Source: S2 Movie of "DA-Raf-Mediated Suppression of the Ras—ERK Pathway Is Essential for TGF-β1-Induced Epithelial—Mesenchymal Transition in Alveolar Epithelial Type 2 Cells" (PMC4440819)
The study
The authors treat the rat alveolar epithelial type 2 cell line RLE-6TN with TGF-β1 to induce EMT, and test what the Ras–ERK pathway and DA-Raf (a splicing isoform of A-Raf that antagonizes this pathway) do in it.

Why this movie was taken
It follows Smad2, a carrier of the TGF-β signal, in a living cell transfected with DAraf siRNA1 to knock down DA-Raf; a companion movie (S1) shows a control siRNA cell. The cell expresses mCherry-tagged Smad2. The colours are a pseudocolour scale of mCherry–Smad2 fluorescence intensity; no colour key is printed in the frames. Single panel, confocal laser-scanning microscope, one image every 24 s for 60 min after adding 0.5 ng/ml TGF-β1; elapsed time is printed at lower right (h:min:s). No scale bar in the frames. The authors measured intensity in the nucleus and cytoplasm.

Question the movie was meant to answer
How is Smad2 distributed between cytoplasm and nucleus in a DA-Raf knockdown cell during the hour after TGF-β1 addition, and does this change?

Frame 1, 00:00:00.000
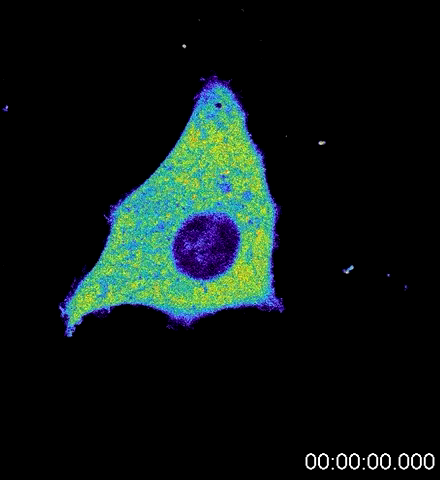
At the start of TGF-β1 exposure, this alveolar type 2 cell holds nearly all its Smad2 in the cytoplasm. The mCherry–Smad2 signal is high and fairly even through the cell body, while the nucleus sits near the bottom of the intensity scale, with only faint patches inside. The small dim spots in the cytoplasm are probably vesicles or organelles that exclude the protein, and the weak signal in the spiky margins probably reflects how thin they are.

From other work, Smad2 shuttles continuously through nuclear pores, and without ligand export and cytoplasmic retention outweigh import. TGF-β1 makes its type II receptor activate the type I receptor, which phosphorylates Smad2 at its C-terminus. Phospho-Smad2 then joins Smad4 and builds up in the nucleus, usually within tens of minutes, to regulate EMT genes. ERK can phosphorylate Smad2's linker region, which in some cells limits this accumulation.

DA-Raf binds Ras without a kinase domain, so its knockdown should free Ras–ERK signalling. The experiment asks whether Smad2 can still enter the nucleus under those conditions. This frame gives the baseline: strong nuclear exclusion, as expected before signalling takes effect. It cannot separate a knockdown effect from the ordinary resting state; that needs the control cell.

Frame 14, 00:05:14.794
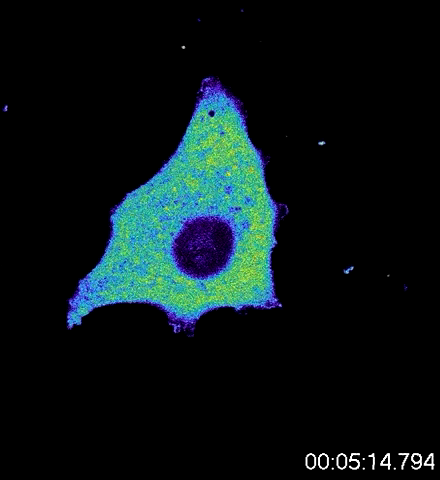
Five minutes into TGF-β1, Smad2 has not begun to build up in the nucleus. The nucleus still sits near the bottom of the scale, and its faint internal patches have weakened rather than filled in. That fits the pathway's early delay: receptors must assemble and phosphorylate enough Smad2, which must then pair with Smad4, before nuclear retention outweighs export. Receptor activation may already be under way, but this reporter shows only where Smad2 is, not whether it is phosphorylated.

The cytoplasmic signal has also dropped modestly, mostly after about two and a half minutes, with no matching nuclear gain, so Smad2 has not moved inward. Because the nuclear cross-section shrinks slightly too, a small focus shift, perhaps with bleaching, probably explains the dimming.

Meanwhile, the cell remodels its edges, putting out small, thin protrusions at the tip, side and lower margin. This is probably ordinary actin-driven activity; nothing here ties it to TGF-β1 or the knockdown.

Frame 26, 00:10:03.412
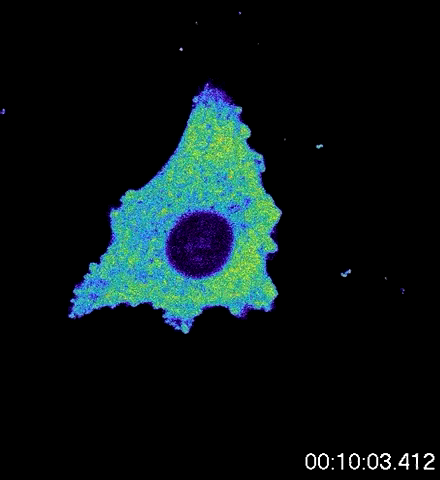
Ten minutes into TGF-β1, the cell still keeps Smad2 out of its nucleus, while its surface has become much more active. Nuclear signal stays near the bottom of the scale, so import and retention do not yet outweigh export. Cytoplasmic Smad2 is roughly steady, which argues against strong continuous bleaching as the cause of the earlier dimming. The nuclear profile is slightly larger, probably from a change in focus or cell shape.

From about six to eight minutes, smooth edges break into rounded lobes around most of the cell, and these persist. Many are nearly spherical and carry Smad2 signal close to that of the cell body, so they are filled with cytosol and look like blebs, perhaps driven by actomyosin contraction, though some edges may still ruffle. TGF-β1 can activate Rho and Rac independently of Smads in other cells, but stress from imaging or adding medium could also explain this.

Near the tip, a sharp Smad2-free vacuole present from the start has moved inward, shrinks from about eight minutes and is lost by ten, probably a macropinosome losing its fluid.

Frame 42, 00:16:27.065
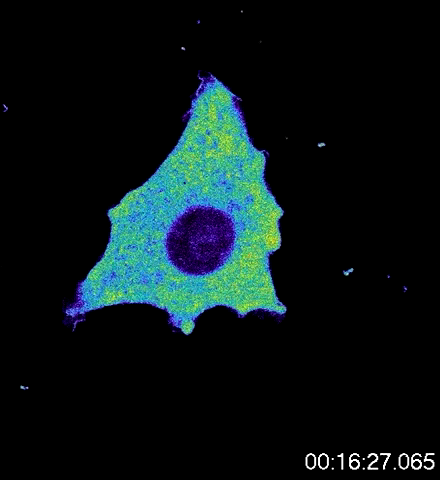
The first hint of Smad2 entering the nucleus may now be showing. The nuclear signal looks slightly and more evenly higher than at ten minutes, rising gradually, while the nuclear profile barely changes in size. This would fit phospho-Smad2 complexes beginning to be retained. The gain is small, though, and could still be cytoplasmic light from above or below the nucleus. Cytoplasmic Smad2 stays far higher and roughly steady, so exclusion still dominates.

Meanwhile, the cell calms its surface. Its lobes flatten between about 12 and 16 minutes, first along the upper sides, leaving smooth edges and concave arcs between anchored corners. The burst was therefore transient, though a few lobes remain. Such arcs usually reflect contractile actin under tension between adhesions, so cortical tension has probably been restored. At the upper tip, Smad2-rich cytosol fills a previously thin margin, and thin ruffles or filaments persist beyond it. The recovery suits a passing response to TGF-β1 or to handling equally well.

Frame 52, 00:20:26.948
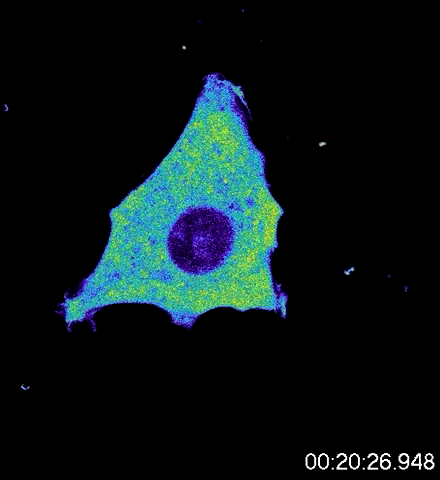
Smad2 is starting to collect in the nucleus at a low level, carrying on from the hint seen at sixteen minutes. The nuclear interior brightens by roughly a quarter on the uncalibrated display scale, mostly before 18 minutes, then holds, while particles outside the cell change little in brightness and the nuclear profile shrinks only slightly. One dark area, probably a nucleolus, stays dark as the nucleoplasm around it brightens; cytoplasm lying above or below the whole nucleus would be expected to lift both. This fits phospho-Smad2 complexes being retained, although some of the brighter centre could be an envelope fold. The nucleus remains far below the cytoplasm, whose signal is steady, so the amount transferred is small.

The cell continues to settle, now confining most edge activity to its corners. The right-side lobes flatten further and the rounded lower lobe collapses, while cytosol fills the lower-left corner and thin sheets or ruffles come and go at the tip and lower-right corner. Probably actin assembly persists at these adhesive corners while contractile arcs hold the margins between them taut.

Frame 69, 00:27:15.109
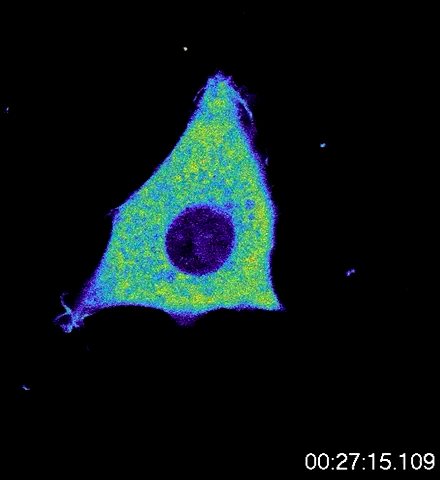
At 27 minutes, the cell keeps most Smad2 in its cytoplasm, but the small nuclear pool has grown a little more. Nuclear signal climbs slightly between about 22 and 26 minutes, while the dark area keeps its place and stays dark, as expected of a nucleolus surrounded by nucleoplasm that contains Smad2. In the last minute or so the nucleus dims as its profile widens and particles outside the cell fade, so focus has probably moved away from the substrate; even this section looks slightly brighter inside than the darkest nuclei at eight to eleven minutes. Import and retention therefore seem to exceed export only modestly. Cytoplasmic Smad2 is steady to slightly higher, with no sign of depletion.

Meanwhile, the cell pulls in and tightens its margins. The right side straightens and the lower-right corner sharpens. Cytosol drains from the lower-left corner, mainly after about 25 minutes, leaving a thin stalk ending in ruffles or fibres. Probably contraction is drawing the cell body away from a corner that remains attached, though the focus change may exaggerate the thinning. Tip ruffles still come and go.

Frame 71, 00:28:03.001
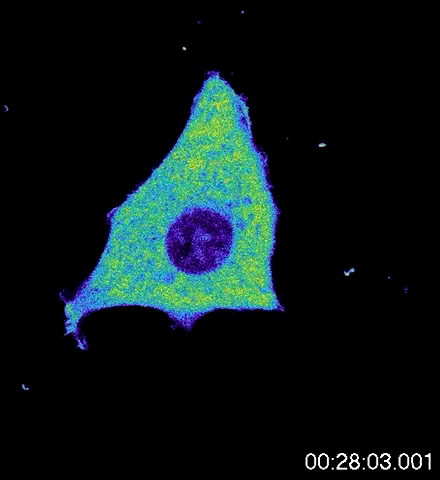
The cell still holds Smad2 in its cytoplasm at 28 minutes, and the apparent nuclear rise in this 48-second interval is probably not import. The brighter centre returns in the same place, with more diffuse patches around it, just as the nuclear profile narrows slightly. At the same time the thin margins, tip and lower corners gain signal, and more of the particles outside the cell come into view. Together these fit the optical section moving closer to the substrate, where it catches more cytoplasm beneath the nucleus. Cytoplasmic Smad2 shows no matching loss.

The lower-left corner now appears as a thicker, Smad2-containing stalk still joined to the cell body, so the earlier note's draining of cytosol was probably exaggerated by focus. Some remodelling there is likely real: the forked end gives way to a hooked process extending beyond the corner, probably through actin-driven protrusion or ruffling at a persistent attachment, while the concave margins beside it stay taut.

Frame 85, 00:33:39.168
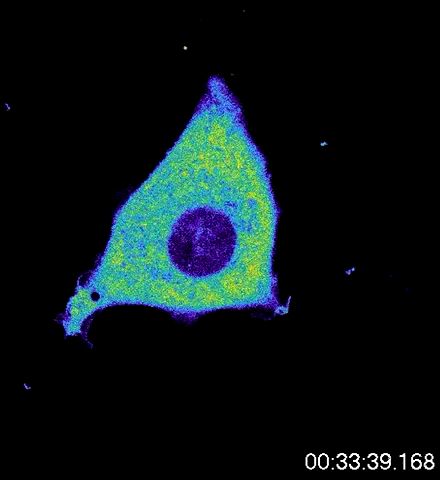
The cell appears to have swallowed a droplet of medium at its lower-left corner. Ruffles there enclose a small dark space by about 30 minutes. It is irregular at first, becomes a sharp, round, Smad2-free compartment by about 32 minutes, and moves from the corner toward the cell body. Ruffle closure, rounding and inward movement fit macropinocytosis, so some of the earlier forked and hooked processes were probably folding ruffles. Ras activity and TGF-β1 can each promote this uptake in other cells, but nothing here ties it to either, and a similar vacuole was already present near the tip when TGF-β1 was added. At the lower-right corner a new curled ruffle appears late.

Smad2 stays mostly outside the nucleus. The central patches brighten from about 31 minutes and fade after 32:30 as the nuclear profile widens and the tip and external particles dim, so this swing is probably focus. Beneath it, the nucleus at 33:39 is brighter than in a section of similar particle brightness near 29 minutes, while the nucleolar area remains darkest, so slow net import probably continues.

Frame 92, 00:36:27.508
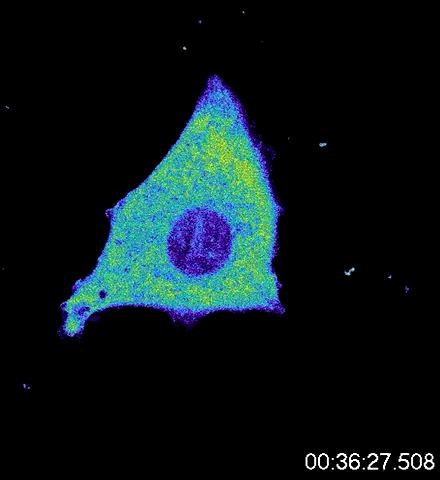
Smad2 remains mostly cytoplasmic over a low nuclear pool that does not clearly grow in this interval, and the cell continues to fold membrane at its corners. The nucleus brightens around 34 to 35 minutes and again in the last 24 seconds, each time as external particles brighten, and is lower in between, so these swings are probably focus moving toward and away from the substrate. The central nuclear streak sharpens into a narrow line from about 35 minutes. That shape suits a groove or fold in the envelope holding cytoplasm, better than diffusely retained Smad2, though this remains a guess.

At the lower-left corner, a looped ruffle forms by 34 minutes and is gone by 35. New Smad2-free spaces then open in the stalk, possibly further macropinosomes, though their irregular outlines could still be gaps between folds. The vacuole stays round and moves little until the final frame, where it looks smaller and farther inward; shrinkage cannot be separated from the focus change. The lower-right ruffle folds back, and a thin process on the left flank shortens to a point above a newly concave margin, suggesting tension on an anchored site.

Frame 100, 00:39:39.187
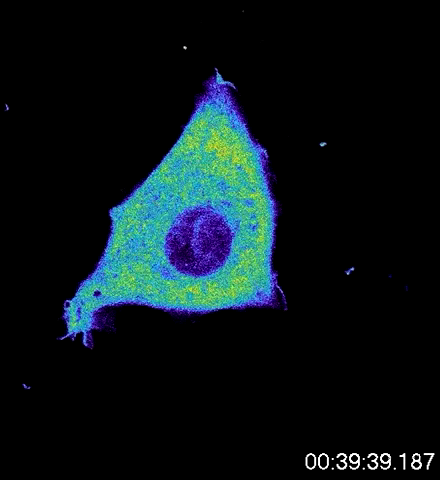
Nearly forty minutes into TGF-β1, the cell still holds most Smad2 in its cytoplasm. The sharp nuclear rise at 36 minutes eases as external particles fade, but the nucleus does not return to its early darkness: its signal remains about twice that at ten minutes on the display scale, against roughly steady cytoplasm. A small retained pool is therefore likely. The central streak persists and ends as a curved band. A continuous, bending line fits an envelope groove or fold, though focus drift may alter its outline.

Meanwhile, the cell shifts its edge activity. The faint lower lobe retracts, a ruffle on the upper right flank rises and folds back by about 38 minutes, and from about 39 minutes a curled fold crowns the tip. The lower-left corner extends thin processes and a faint sheet into the adjoining concavity, probably through renewed actin assembly.

The vacuole stays round and makes no net progress inward; it recovers only part of the size it had before 36 minutes, so some of its shrinkage may be real. The irregular stalk spaces close within about a minute, favouring gaps between folds over macropinosomes.

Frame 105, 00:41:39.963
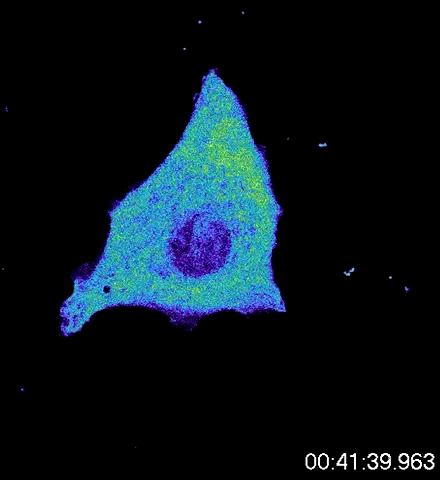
Smad2 is still mostly cytoplasmic, and the late loss of nuclear contrast is probably not import. Over about 90 seconds the nuclear streak broadens toward the upper nuclear edge, where it seems to merge with the cytoplasm, strengthening the case for an envelope groove. Only in the last 24 seconds does the cytoplasm dim while the nucleus looks patchier and narrower. The thin lower lobe and more external particles appear at the same step, so focus has probably moved toward the substrate; net transfer should be more gradual.

The cell keeps folding membrane at its corners. Lower-left processes become loops by 40:27 that vanish within a minute without leaving a new round vacuole, suggesting ruffles that failed to seal. Activity then shifts to the stalk's outer flank, where a curved ruffle gives way to a thin sheet, and the tip's fold opens and fills with cytosol.

The existing vacuole regains its width, so its narrowing was transient or optical, and creeps inward again, correcting the note that it had stopped.

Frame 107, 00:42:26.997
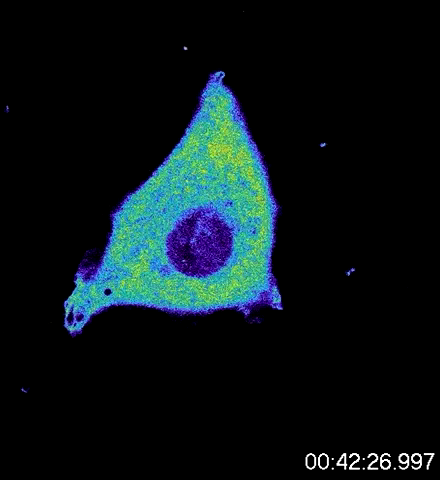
Smad2 is still mostly cytoplasmic at 42 minutes, and the recent loss of contrast reverses within one 24-second step. The nucleus is at its patchiest at 42:03. It then darkens and widens while cytoplasmic Smad2 brightens, the lower lobe vanishes and most external particles fade or disappear. Such a coordinated jump fits focus moving away from the substrate, not a burst of nuclear export. The nucleus settles close to its level at forty minutes, so the jump leaves the modest nuclear pool unchanged. The nuclear streak persists but narrows, as expected if an envelope groove holds cytoplasm.

This higher section shows open loops at the lower-left corner, a small loop at the tip and a curled edge at the lower right. These are probably ruffles standing above the substrate, though some may be newly formed. The flank sheet also remains, while the vacuole keeps its shape and barely moves. The lower lobe is probably a thin basal lamella, so its retraction reported at 39 minutes may have been partly optical.

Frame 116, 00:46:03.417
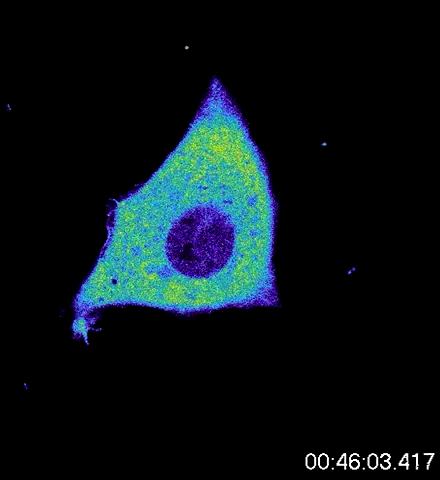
Smad2 is still mostly cytoplasmic at 46 minutes, and the small nuclear pool shows no clear further gain over this interval, with cytoplasmic signal roughly steady. Import and export are probably close to balance for now. The nuclear streak runs from the upper nuclear edge through most of the interval and fades only at the end as the nuclear profile widens and external particles dim, behaving like an envelope groove leaving the optical section rather than Smad2 being exported.

The cell meanwhile draws cytosol out of its corners. The lower-left loops close by about 43:40, then the stalk narrows, leaving a Smad2-containing knob with fine processes joined by a thin neck. The tip also thins progressively and pulls back slightly. Contraction against remaining attachments is probable, though focus drift may exaggerate both. Ruffling shifts to the left flank, where a thin sheet spreads up to the shoulder, while the lower-right folds smooth out.

The vacuole travels farther inward and shrinks step by step to about half its area at 42 minutes, before the final focus shift as well as across it. This suits a macropinosome losing fluid, as macropinosomes elsewhere contract while moving inward [PMC4179697].

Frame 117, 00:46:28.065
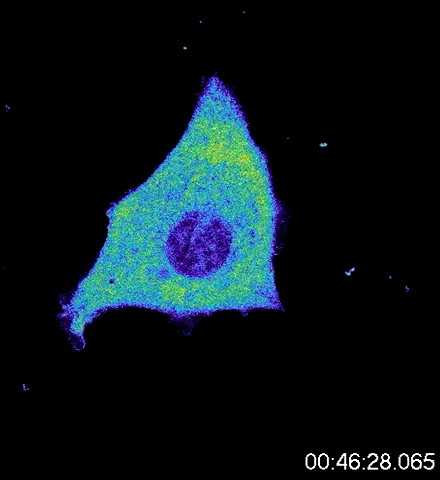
The cell still keeps Smad2 out of its nucleus, and the patchier, slightly higher nuclear signal in this single 24-second step is probably not import. The nuclear profile narrows and the streak from its upper edge returns, while the faint lower lobe and more external particles appear. As in earlier jumps, this fits an optical section moving back toward the substrate, where an envelope groove and cytoplasm beneath the nucleus add signal.

This section also shows a thick, Smad2-filled stalk joining the lower-left knob to the cell body, and a fuller tip, so the draining of cytosol described in the last note was largely optical. The corner probably remains broadly attached at its base. Thin margins appear there and on the right flank, probably basal lamellae, while the left-flank sheet disappears, suggesting a ruffle raised above the substrate. The dim, rimmed lobe beyond the stalk may be a new ruffle loop. The vacuole stays almost in place; its fainter interior may also reflect focus.

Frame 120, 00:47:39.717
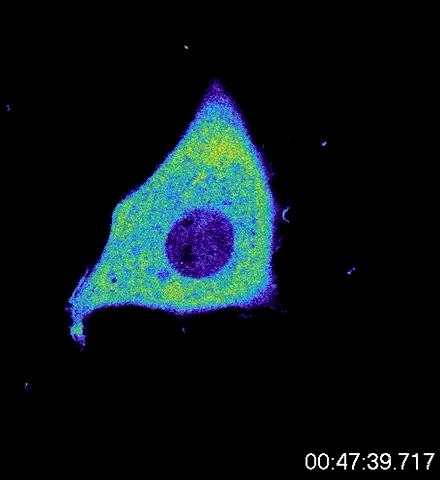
The cell keeps most Smad2 in its cytoplasm, but this section gives a cleaner view of the small pool inside the nucleus. The nucleus stays streaked until 47:15; in the final 24 seconds its signal falls and becomes even as the profile widens, the tip and lower-right corner dim, and the lower lobe nearly vanishes, which fits focus moving away from the substrate. With the groove out of section, two darker spots stand out, probably nucleoli, against nucleoplasm that is brighter than at 27 minutes, even though external particles are dimmer now. Focus cannot easily explain that, so some Smad2 has probably been imported and retained.

The vacuole almost disappears at 47:15 and returns in nearly the same place at 47:39, so it probably lies above the basal section. It is nevertheless small in every frame, supporting real shrinkage.

The cell ruffles its right flank: small Smad2-containing folds emerge by 47:15, then a curled arc appears just outside the edge, probably the crest of a raised ruffle. At the lower-left stalk, the dim rimmed lobe is gone by 46:51, and a loop appears along the outer flank, later seen as thin strands, suggesting continued membrane folding there.

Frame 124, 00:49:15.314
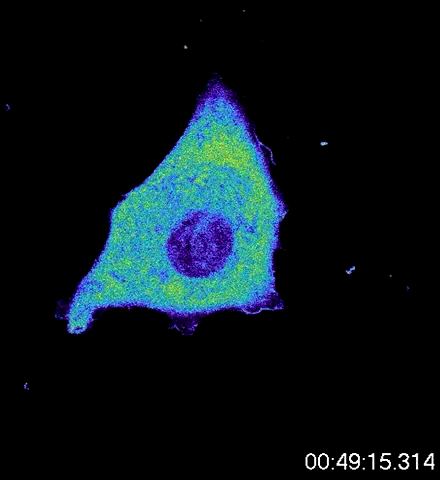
The cell still holds most Smad2 in its cytoplasm at 49 minutes, and the nuclear rise over the last 72 seconds is probably not new import. The nucleus is lowest, most even and widest at 48:03, when external particles almost vanish and focus lies farthest from the substrate. Even there its nucleoplasm is uniformly brighter than in any frame near ten minutes, with dark, probably nucleolar, spots standing out, so a modest nuclear Smad2 pool is genuine. A streak then returns from the upper edge and broadens into patches as the profile narrows, while external particles and the thin lower lobe reappear, fitting focus drifting back through an envelope groove. The vacuole, distinct and elongated at 48:03, fades with the same shift, supporting its position above the basal section.

The right flank keeps ruffling: its arc largely disappears by 48:03, a long thin fold rises by 48:27, and a curled strand appears higher up by 49:15. At the lower-right corner, a curled fold gives way to a thin sheet with a Smad2-rich rim, probably a ruffling lamella. The lower-left stalk looks thicker, partly optically, and its end now encloses a small dim space, perhaps a ruffle cup that may or may not seal.

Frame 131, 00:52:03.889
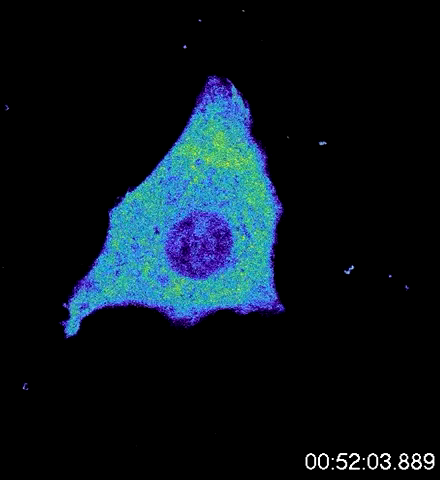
The cell still keeps most Smad2 in its cytoplasm at 52 minutes, while its nuclear pool is a little larger than it was ten minutes ago. The streak from the upper nuclear edge shortens into a brighter patch by about 50 minutes, which a fixed envelope groove still explains. The rest of the nucleus, mottled with darker, probably nucleolar, spots, stays slightly brighter than in sections of similar particle brightness at 42 to 45 minutes, so slow net import has probably resumed. The slight cytoplasmic dimming comes only in the last 24 seconds, as external particles brighten, so focus is a likely cause.

The cell shifts its ruffling to the tip. The right-flank strand fades by 50:27 as a faint fold rises beside the tip. That fold sharpens, brightens and moves inward, then merges into a blunter, Smad2-containing tip, probably through actin-driven ruffling and fold-back. The lower lobe fills with cytosol, although focus may contribute, and the lower-right folds resolve into a sharp corner.

The lower-left stalk narrows, and a dim loop at its end disappears without leaving a clear new vacuole. The older vacuole reappears small and round, then is barely visible by 52:03, continuing a shrinkage seen in near and far sections alike.

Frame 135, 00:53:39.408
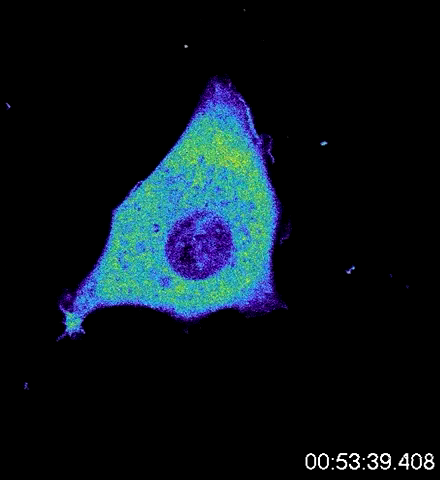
Smad2 remains mostly cytoplasmic near 54 minutes, and its cytoplasmic signal recovers by 52:27. Several external particles fade at the same step, so this again suggests a focus shift. The patch at the upper nuclear edge keeps its place and the dark, probably nucleolar, spots stay distinct. Around them the nucleoplasm holds its modest Smad2 level, roughly half the cytoplasmic value on the uncalibrated display scale, so the nuclear pool is sustained but far from filling the nucleus.

The cell spreads its ruffling from the tip down the right flank. The tip fold, which the last note described as merging, still shows as a separate strand and lies lower along the margin by 53:39, with a curled ruffle beside it from 53:15 and a fainter loop farther down. A small fold at the left shoulder settles against the edge, suggesting fold-back. The lower-left knob grows fine radiating processes and a dim loop by 53:15, probably actin-rich protrusions at a lasting attachment. The tip and lower-right corner thin, perhaps partly optically. A tiny Smad2-free dot on the vacuole's inward path until about 53:15 is probably its shrinking remnant.

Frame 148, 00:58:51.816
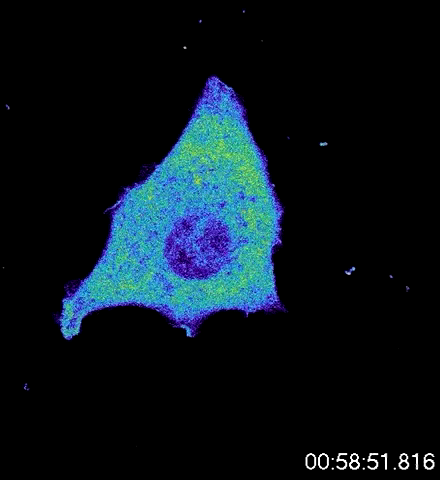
Nearly an hour into TGF-β1, the cell still holds most Smad2 in its cytoplasm, with a modest nuclear pool that persists. The streak from the upper nuclear edge remains and broadens into patches after about 57 minutes, beside dark, probably nucleolar, spots. The jump in nuclear signal and cytoplasmic dimming in the last 48 seconds comes as external particles reappear and the tip fills, so it is mostly focus; before it, the nucleus was steady. Such limited accumulation could reflect freed ERK signalling restraining Smad2, but a low ligand dose, excess tagged Smad2 or a poorly responding cell would also fit.

The cell keeps cycling its ruffles. The upper right-flank folds settle against the edge by about 55:40, while a curled fold lower on that flank stands out until about 56:30 before flattening. The lower-right fold gives way to a thin sheet, and activity appears at the left shoulder by 58. The lower lobe now extends and ends in a Smad2-rich hook, suggesting real protrusion alongside the focus effect. The lower-left sheet seen at 55:15 narrows to a strand and is gone by 56:27, while its stalk persists, consistent with lasting attachment.

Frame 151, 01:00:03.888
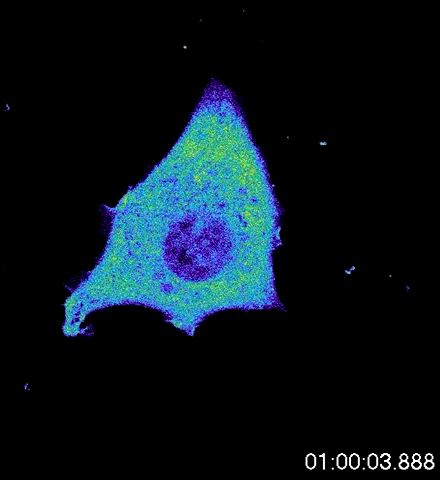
The cell ends the hour with Smad2 still mainly cytoplasmic but with more in the nucleus than in its first fifteen minutes. The nucleus becomes lower and more even by 59:39 as the tip and several external particles dim; the upper streak then partly returns, so the latest swing is largely focus. Even the lower frame stays well above the early nuclear level, and the dark, probably nucleolar, spots remain distinct. Across the hour, this knockdown cell shows slow, partial nuclear accumulation that never reaches the cytoplasmic level. That is compatible with freed Ras–ERK signalling restraining Smad2, but ERK activity and Smad2 phosphorylation are not visible here, and weak receptor activation would look the same.

The cell is still ruffling. The lower lobe's hook shortens into a knob, then cytosol fills a pointed corner, and the left-shoulder process folds in before a thin sheet spreads below it. Gaps open in the lower-left stalk, probably between membrane folds. A small, rounded Smad2-poor patch near the lower edge of the nucleus sharpens from 59:15; it had been visible for many minutes alongside the swallowed vacuole, so it is a separate structure, probably an organelle.

